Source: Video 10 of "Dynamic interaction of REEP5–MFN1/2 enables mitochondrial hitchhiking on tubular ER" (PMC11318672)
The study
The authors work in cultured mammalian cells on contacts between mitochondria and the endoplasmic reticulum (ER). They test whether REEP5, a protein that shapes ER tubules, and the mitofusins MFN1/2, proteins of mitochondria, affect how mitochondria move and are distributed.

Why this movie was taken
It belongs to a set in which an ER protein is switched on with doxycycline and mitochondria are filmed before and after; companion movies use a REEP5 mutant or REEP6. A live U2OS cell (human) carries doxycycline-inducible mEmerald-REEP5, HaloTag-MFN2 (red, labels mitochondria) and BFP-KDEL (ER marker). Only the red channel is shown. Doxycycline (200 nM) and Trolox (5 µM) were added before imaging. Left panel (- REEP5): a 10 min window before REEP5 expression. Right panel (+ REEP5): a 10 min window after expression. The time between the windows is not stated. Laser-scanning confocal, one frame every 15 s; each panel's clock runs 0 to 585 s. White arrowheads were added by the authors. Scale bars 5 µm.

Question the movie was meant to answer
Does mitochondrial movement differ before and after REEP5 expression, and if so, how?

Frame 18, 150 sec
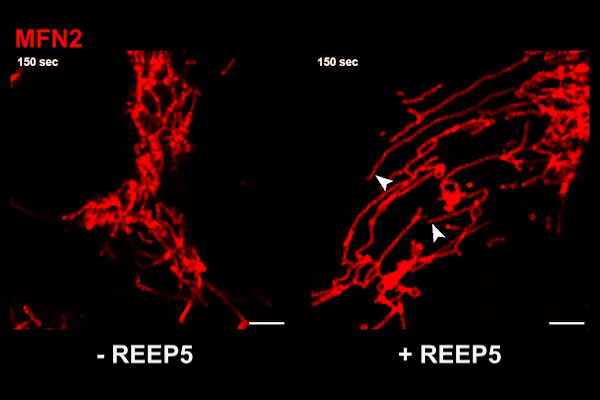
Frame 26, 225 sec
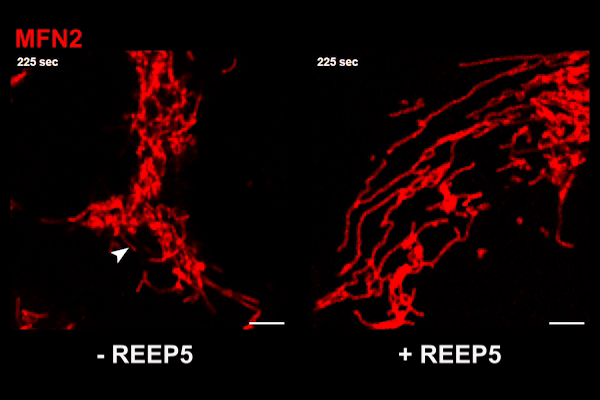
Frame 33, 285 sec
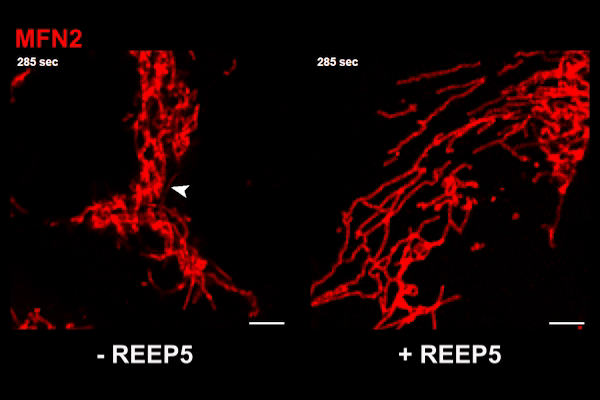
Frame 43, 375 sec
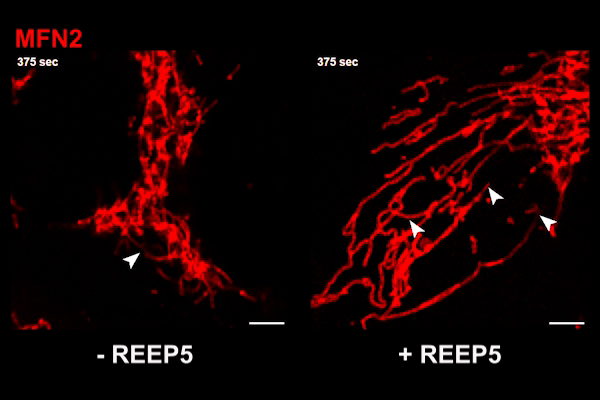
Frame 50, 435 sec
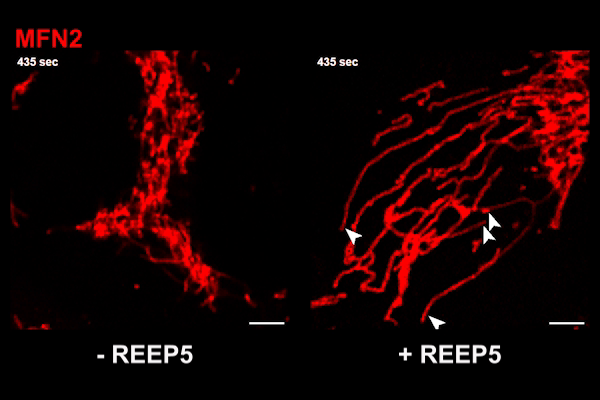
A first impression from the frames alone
A round, dim-centred mitochondrion stays almost still for minutes, and the later connection hub forms at its site. Seen: a rounded body with a paler interior, a ring or disc, sits at the clump's inner end from about 120-135 s to at least 420 s. It shifts only about 2 µm while neighbouring tubules run, break and relink. From 465 s a bright multi-branched knot occupies nearly the same place, and the lasting bridge to the central mass starts there. A similar round body lies at the lower edge of the central cluster at 0-75 s and may be the same one, moved toward the clump. Established: mitochondria can form rings or spheroids when stressed or when a tubule fuses with itself. Inference: it may be an anchored node that resists pulling and collects fusion partners, or a mitochondrion wrapped around another organelle.

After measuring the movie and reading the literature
Round mitochondrial bulb sits where a knot forms
In one human cell a round mitochondrial swelling about 1.8 µm wide drifted about 2.5 µm in four and a half minutes beside a mitochondrial clump and was then covered by a bright knot, but this was seen once, a similar ring beside a knot in another cell was not covered in ten minutes, and whether the swelling had any part in forming the knot is untested.

Mitochondria are mostly thin tubules, but one can round up locally into a bulb or cup. The first reader saw such a body after REEP5 expression and proposed an anchored node from which a hub grew. The body is real. The hub role rests on one event in one cell. No chance test against ordinary crossings was run, and fusion, depth and organelle identity cannot be tested here.

After repeats are removed, 40 time points remain. The body is about 1.8 µm across, dimmer than the bright tubules around it, disc-like in most frames and more ring-like at 420 s. At 0-90 s a matching bulb ends a tubule under the central cluster; between 105 and 120 s it appears to move 3.1 µm. No clear disc is visible at 135 s, so identity is likely rather than proven.

From 150 to 420 s it drifts 2.5 µm net, with a median step of 0.31 µm. Positions were hand-seeded and two could not be refined. This is slow drift; anchoring was not tested.

From 465 s a bright knot covers the place within about 1 µm of the last sighting. Saturated area rises from 0.13 to 0.50 by 495 s, then falls to 0.24 by 585 s, when mean signal is back at its 420 s level. The count of tubules crossing a circle round the site does not rise, and a tubule toward the central mass ran there by 150 s. Tubules bunching over a bystander explain this equally well. Whether the body fused, left focus or is hidden cannot be told.

Two round bodies were recognised by eye in the six panels of Videos 10-12, and one was followed by a knot over it. The other, a ring in Video 11 before mutant expression, sits beside a star-shaped knot and is not covered; automatic tracking of it failed. Nothing convincing was found in Video 12. Video 7 shows rounded MFN2 outlines in the Sec61β cell too. REEP5 induction is thus not required for the shape.

Figure 4 shows this experiment, apparently with this very cell in 4J, but too coarsely to find the body. Figure S2, the text passages and the review passages do not mention it. The nearest opened paper, PMC5762872, describes spheroids formed through a bulb after uncoupling; PMC4247758 links spheroids to mitofusins. What is left as new is one such body followed for minutes, without uncoupler, until a knot covered it.

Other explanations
1. An anchored node that collects fusion partners (about 5%). For: it outlasts neighbouring rearrangements and coincides with the later knot, 1 event. Against: 2.5 µm drift, an apparent 3.1 µm jump before, no rise in branches, Video 11 ring not covered. No anchor or fusion readout.
2. A mitochondrion cupped round another organelle (about 15%; can overlap the best explanation). For: outer-membrane label, dim interior, Video 7 bodies with bright inclusions. Against: interior not dark in most frames; no organelle marker; Fig. 4J ER panel too coarse to register.
3. A flat coil or projected loop (about 12%). For: open loops lie in the clump, and the body looks ring-like at 420 s. Against: filled disc in most frames.
4. Different bodies before and after 105-150 s (about 15%). For: stretched at 105 s, no clear disc at 135 s. Against: same size and look, plausible speed (0.21 µm/s). Different bodies within 150-420 s are less likely.
5. Display, repeat or compression artefact for the body itself (under 3%): it persists through many independent time points. Saturation does help hide it within the knot.

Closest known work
Nearest opened: PMC5762872 (passages). Uncoupled mitochondria shorten within minutes through a spherical bulb into spheroids with weakly fluorescent centres, most indented or vase shaped. Same: bulb on a tubule, dim centre, micrometre scale. Differs: uncoupler-treated and widespread; no journey to a crossing or later knot. Left as new: one such body without an uncoupler, followed for minutes in a REEP5-expressing cell until a knot covered it.
PMC4247758 (opened): letter on ring or cup shaped spheroids requiring MFN1 or MFN2, after drug stress. Same: shape and mitofusin link. Differs: no network hub.
PMC5320486 (opening of abstract only): spherical mitochondria under oxidative stress.
PMC3359327 (opening of abstract only): fusion and fission sequences in living cells, no round body described there.
PMC11318672 (source, opened): directional movement and hyperfusion; no round body found.

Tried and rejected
A loose disc detector marked hundreds of tubule crossings per panel. A stricter one found the body in two tracks but also linked crossings and haze: in Video 10 it gave another 7-point track at 0-90 s that proved to be tubules, and far more hits in Video 11's hazy right panel, so its counts are not used as rates. It did not link the body after 255 s. Two automatic trackers of the Video 11 ring drifted off target, so none of their numbers is used and the ring is judged by eye. Registration with Figure 4J failed for resolution. No chance test against ordinary crossings was run. Literature searches matched titles and abstracts only, so absence of a match is weak evidence.

